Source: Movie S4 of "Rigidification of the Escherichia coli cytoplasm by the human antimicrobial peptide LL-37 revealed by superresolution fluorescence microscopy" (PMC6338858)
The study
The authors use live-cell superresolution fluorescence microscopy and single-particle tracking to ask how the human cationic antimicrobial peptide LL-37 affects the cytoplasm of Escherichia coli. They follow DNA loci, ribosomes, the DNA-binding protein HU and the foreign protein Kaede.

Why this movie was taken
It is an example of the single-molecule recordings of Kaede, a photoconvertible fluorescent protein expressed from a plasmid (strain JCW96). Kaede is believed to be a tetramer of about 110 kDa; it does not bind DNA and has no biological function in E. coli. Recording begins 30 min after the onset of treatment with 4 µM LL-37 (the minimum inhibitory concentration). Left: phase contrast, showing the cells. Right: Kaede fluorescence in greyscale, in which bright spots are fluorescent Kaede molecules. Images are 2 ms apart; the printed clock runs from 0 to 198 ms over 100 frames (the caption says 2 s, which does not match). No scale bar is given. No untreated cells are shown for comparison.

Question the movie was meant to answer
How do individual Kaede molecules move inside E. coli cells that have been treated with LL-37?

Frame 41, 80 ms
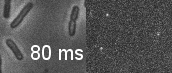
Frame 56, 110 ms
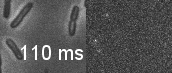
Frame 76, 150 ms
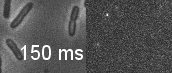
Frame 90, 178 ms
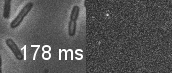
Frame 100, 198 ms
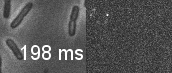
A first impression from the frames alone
Held and mobile Kaede coexist in one LL-37-treated cytoplasm. Seen: at 98-120 ms a compact spot stays at one pole of the third cell. A separate spot about 1.5 µm away (cell width taken as about 1 µm) is visible in several of the same images and keeps shifting by tenths of a micrometre. Known: Kaede has no E. coli partner, so a uniformly stiff cytoplasm should slow all copies alike. Inference: the cytoplasm may be a patchy, sponge-like network with cross-linked regions and fluid channels, or a minority of Kaede may be trapped or electrostatically bridged by LL-37. Free Kaede plus pre-existing clumps would look the same.

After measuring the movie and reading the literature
Nearly still and moving proteins share one cell
In one of four bacteria filmed after treatment with the antimicrobial peptide LL-37, one spot of a foreign fluorescent protein stayed nearly still at a cell end for 22 ms while a second spot about 1.6 µm away kept diffusing at about the average rate published for treated cells.

LL-37 floods E. coli with positive charge, and the source study shows that DNA loci and some ribosomes then stop moving. Kaede, a foreign protein with no known partner there, is summarised by its mean diffusion, which falls from 5.0 to 2.0 µm²/s. Do all copies slow alike? The decisive test, untreated cells of the same strain, cannot be run: this is the only Kaede movie.

In one of four cells, two copies or clusters behave differently at the same time. A compact spot near one pole is nearly still for frames 51-61 (22 ms), with a mean squared displacement of 0.002-0.006 µm². Simulation puts its diffusion below about 0.5 µm²/s. Exact immobility is not shown, since 98.5% of perfectly fixed simulated spots were tighter; its spread does lie within that of a real fixed spot in the neighbouring cell. In the same 11 images a second spot, 1.35-1.83 µm away, keeps moving, at about 2.2 µm²/s over frames 33-91. Its path is continuous in time, its steps are four times those of the fixed spots, and empty boxes yield almost no detections.

What holds the polar spot is unknown. It vanishes in one frame and is only 1.6 times the volume of the moving spot, which suggests few glowing copies. A clump with one photoconverted copy would look the same. Extra diffuse light in the cap during frames 47-50 may be a mobile copy before capture, or just a dim start.

The paper's pooled Fig. 5B gives indirect support. In values I read by hand, a component as still as the polar spot takes about 15% of steps after LL-37 and about 2% in both controls. The share depends on the assumed width (10-43%). Other results speak against a clean split into held and free: two components fit the LL-37 curve poorly, most steps fall in an intermediate component, and the control curves are not single either. Five other tracks in this movie are also intermediate. A continuum of mobilities is at least as likely.

The authors plot this curve but name a frozen subset only for ribosomes, while suggesting a stickier environment for globular proteins. Both Kaede figures, Fig. 5 and SI Fig. S1B, were viewed. Clumps, which gather at poles of untreated cells, and envelope sticking remain live rivals. The patchy-sponge idea is untested.

Verdict: coexistence is confirmed in one cell; an effect of LL-37 on it is about even odds; mechanism is untested. What is new beyond the source is small: an unremarked spread in Kaede mobility, visible within one cell.

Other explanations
1. Kaede clump at the pole plus free Kaede (0.25 for the polar spot; about 0.5 for the mid-cell spot). For: aggregates gather in nucleoid-free poles of untreated E. coli (PMC3636022); the mid-cell spot lasts 200 ms without dimming; slight polar jiggle would suit a clump. Against: one-frame disappearance, and volume (median 593) only 1.6 times the moving spot's (364). A clump with one photoconverted copy would look the same.
2. Moving trace is several fixed emitters (0.03): random alternation rejected by shuffles; sequential lighting opposed by the 0.145 µm median step.
3. Patchy sponge with fluid channels (0.15): untested. Step size hardly depends on distance from the held spot (r=-0.18), but there are only 48 steps and none came within 0.67 µm. The paper says labelled LL-37 fills cells smoothly.
4. Kaede on envelope, glass or periplasm (0.15): not excluded in 2D; the spot lies inside the polar cap outline.
5. Cell-to-cell variation broadens Fig. 5B: possible for the pooled curve; it cannot explain two mobilities in one cell.

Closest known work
PMC6338858 (source, opened) is nearest: frozen ribosome subset, mean Kaede slowing and the Fig. 5B curve, same treatment. Left as new: naming two Kaede mobilities inside one treated cell (1 of 4), and a reading of Fig. 5B the authors do not state.
PMC7298701 (opened at the Kaede section): same strain and lab, untreated exponential and stationary phase; Kaede uniform in exponential cells, no evidence of preferential interactions, D 4.58, population means. No LL-37.
PMC3636022 (opened by keyword; only abstract and opening passages returned): aggregates at poles in untreated E. coli; basis of the clump rival.
PMC6298785 (opened by keyword): LL-37 uptake and retention, also in minicells; no protein tracking.
PMC5726854 (search abstract only): positively charged fluorescent proteins up to 100-fold slower in E. coli; charge is on the protein, not an added peptide.
PMC10513214 (search abstract only): slower native-protein diffusion at poles of untreated cells.
Bakshi 2011, the original Kaede study cited by the source, could not be found in the open collection, so whether it shows slow Kaede in untreated cells is unchecked.

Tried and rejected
Alternating fixed emitters: rejected by shuffles. Drift or repeated frames: rejected. Fast diffuser still by chance: rejected by simulation. Exact immobility: not established (98.5% of D=0 runs were tighter). Clean two-component Fig. 5B: fits poorly. Mobility gradient from the held spot: none found, low power. Capture from frames 47-50: light excess present, meaning ambiguous. Right-cell pole track (frames 32-42) as a second held case: SD 102 and 129 nm, not held. Nine literature searches found no immobile inert-protein class after LL-37; open titles and abstracts only.

